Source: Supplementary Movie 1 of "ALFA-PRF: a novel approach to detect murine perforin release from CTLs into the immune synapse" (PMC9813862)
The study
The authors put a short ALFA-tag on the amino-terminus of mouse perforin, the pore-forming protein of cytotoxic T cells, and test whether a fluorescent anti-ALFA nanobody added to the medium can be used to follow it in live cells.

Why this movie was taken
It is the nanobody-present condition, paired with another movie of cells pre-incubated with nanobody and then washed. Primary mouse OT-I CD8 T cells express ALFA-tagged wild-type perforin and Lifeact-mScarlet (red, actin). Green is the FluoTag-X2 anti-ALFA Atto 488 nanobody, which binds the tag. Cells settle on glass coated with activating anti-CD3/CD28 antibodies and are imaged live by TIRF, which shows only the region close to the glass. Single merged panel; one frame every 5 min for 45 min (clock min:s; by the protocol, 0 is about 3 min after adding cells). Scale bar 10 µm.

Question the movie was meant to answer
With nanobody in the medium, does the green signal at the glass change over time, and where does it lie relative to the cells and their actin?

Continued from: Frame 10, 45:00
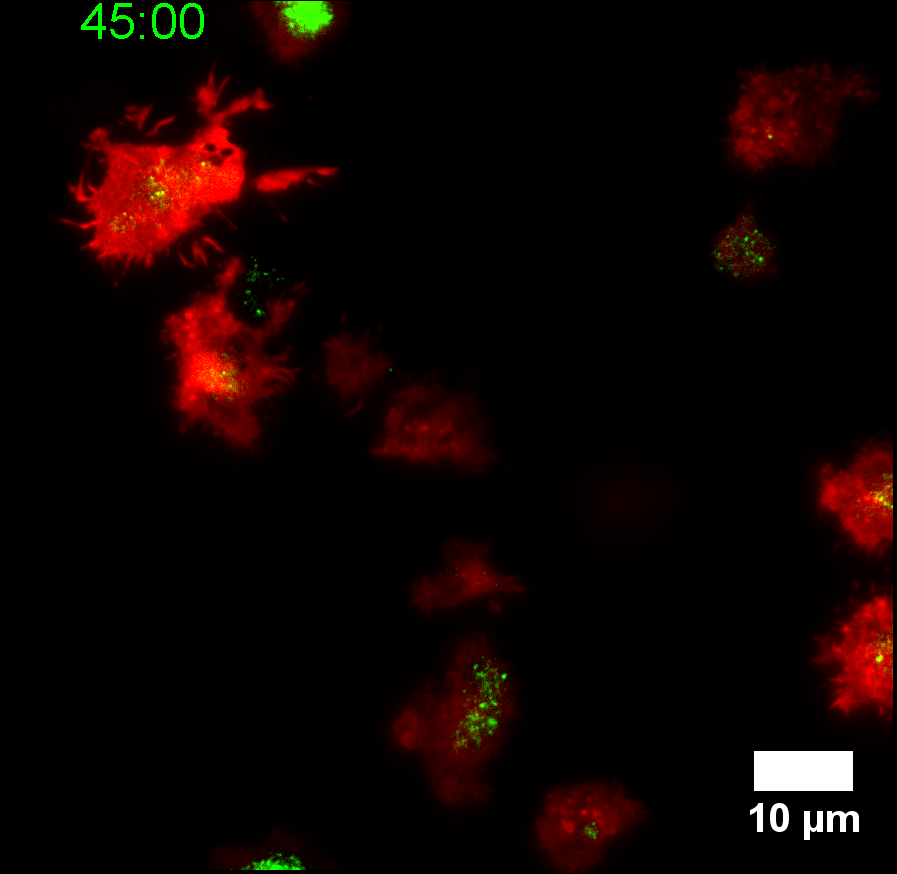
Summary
Cytotoxic T cells kill by fusing perforin-filled granules at an actin-remodelled synapse. Here antibody-coated glass replaced the target, and nanobody in the medium could bind perforin's tag once exposed. At 00:00, two cells touched the glass without visible nanobody signal. By 05:00, at least two of the newly landed cells had spots, the brightest in and beside an actin-poor centre. These grew to 10:00–15:00, probably through repeated release, while other cells started later. From 20:00, actin refilled or shifted around lasting deposits; one cell probably built a second ring beside its first and crawled about 8 µm away. A newcomer at the upper edge already had a dense cluster at 25:00 and tripled its signal by 40:00. Late responders gained spots at 35:00; in one small round cell they became widespread by 40:00, without an actin ring. By 40:00–45:00, the crawling cell's older deposit lay bare of actin and dimming in place while its newer cluster brightened. At the end some signals still rose, others held or faded, and a few cells stayed essentially spot-free despite reshaping their actin.

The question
Yes: nanobody signal at the glass rose from undetectable (00:00) to bright clusters beneath many cells (05:00–25:00), at different times and in very different amounts. It lay mostly inside contacts, first often in or beside actin-poor areas (05:00–15:00), later also under or among actin (35:00–45:00), and once outside actin altogether (40:00–45:00). Bare glass stayed dark, apart from a stuck particle and transient discs that were probably dead cells or debris. The movie alone shows change and location, not secretion. The study's companion movies help: cells preloaded with nanobody and washed, and empty-vector cells with clear actin openings, show no cell-associated spots, and with the calcium chelator EGTA only faint speckle appears in an overexposed cell. Signal therefore needs tagged perforin, nanobody outside and calcium, which strongly favours secretion. Calcium also supports perforin's membrane binding (PMC10400287), and uptake of nanobody during stimulation is not excluded.

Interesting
1. The deposit bared of actin kept its spot pattern at 40:00–45:00. Released perforin may persist as particles: mouse killer T cells on a supported bilayer leave granzyme B particles where they were first attached (PMC8873490). Membrane remnants are an alternative. Moderately sure that it is extracellular. Test with a membrane dye, thrombospondin-1 staining and a membrane-impermeant quencher.

2. The small round cell went from two spots (35:00) to about twenty across its contact (40:00) without a visible ring. Granules may fuse at scattered sites, but labelled endosomes or membrane damage could look similar. Low confidence. Test with fast TIRF of a pH-sensitive granule marker, a viability dye and Munc13-4-deficient cells.

3. The brightest cell kept two sharp actin holes about 1 µm wide in its lobe, essentially without nanobody spots, from 25:00 to 45:00. They may be vacuoles, lifted membrane or stable gaps that granules do not use; high Lifeact could contribute. Low confidence. Test with a membrane dye, interference reflection and a lower Lifeact level.

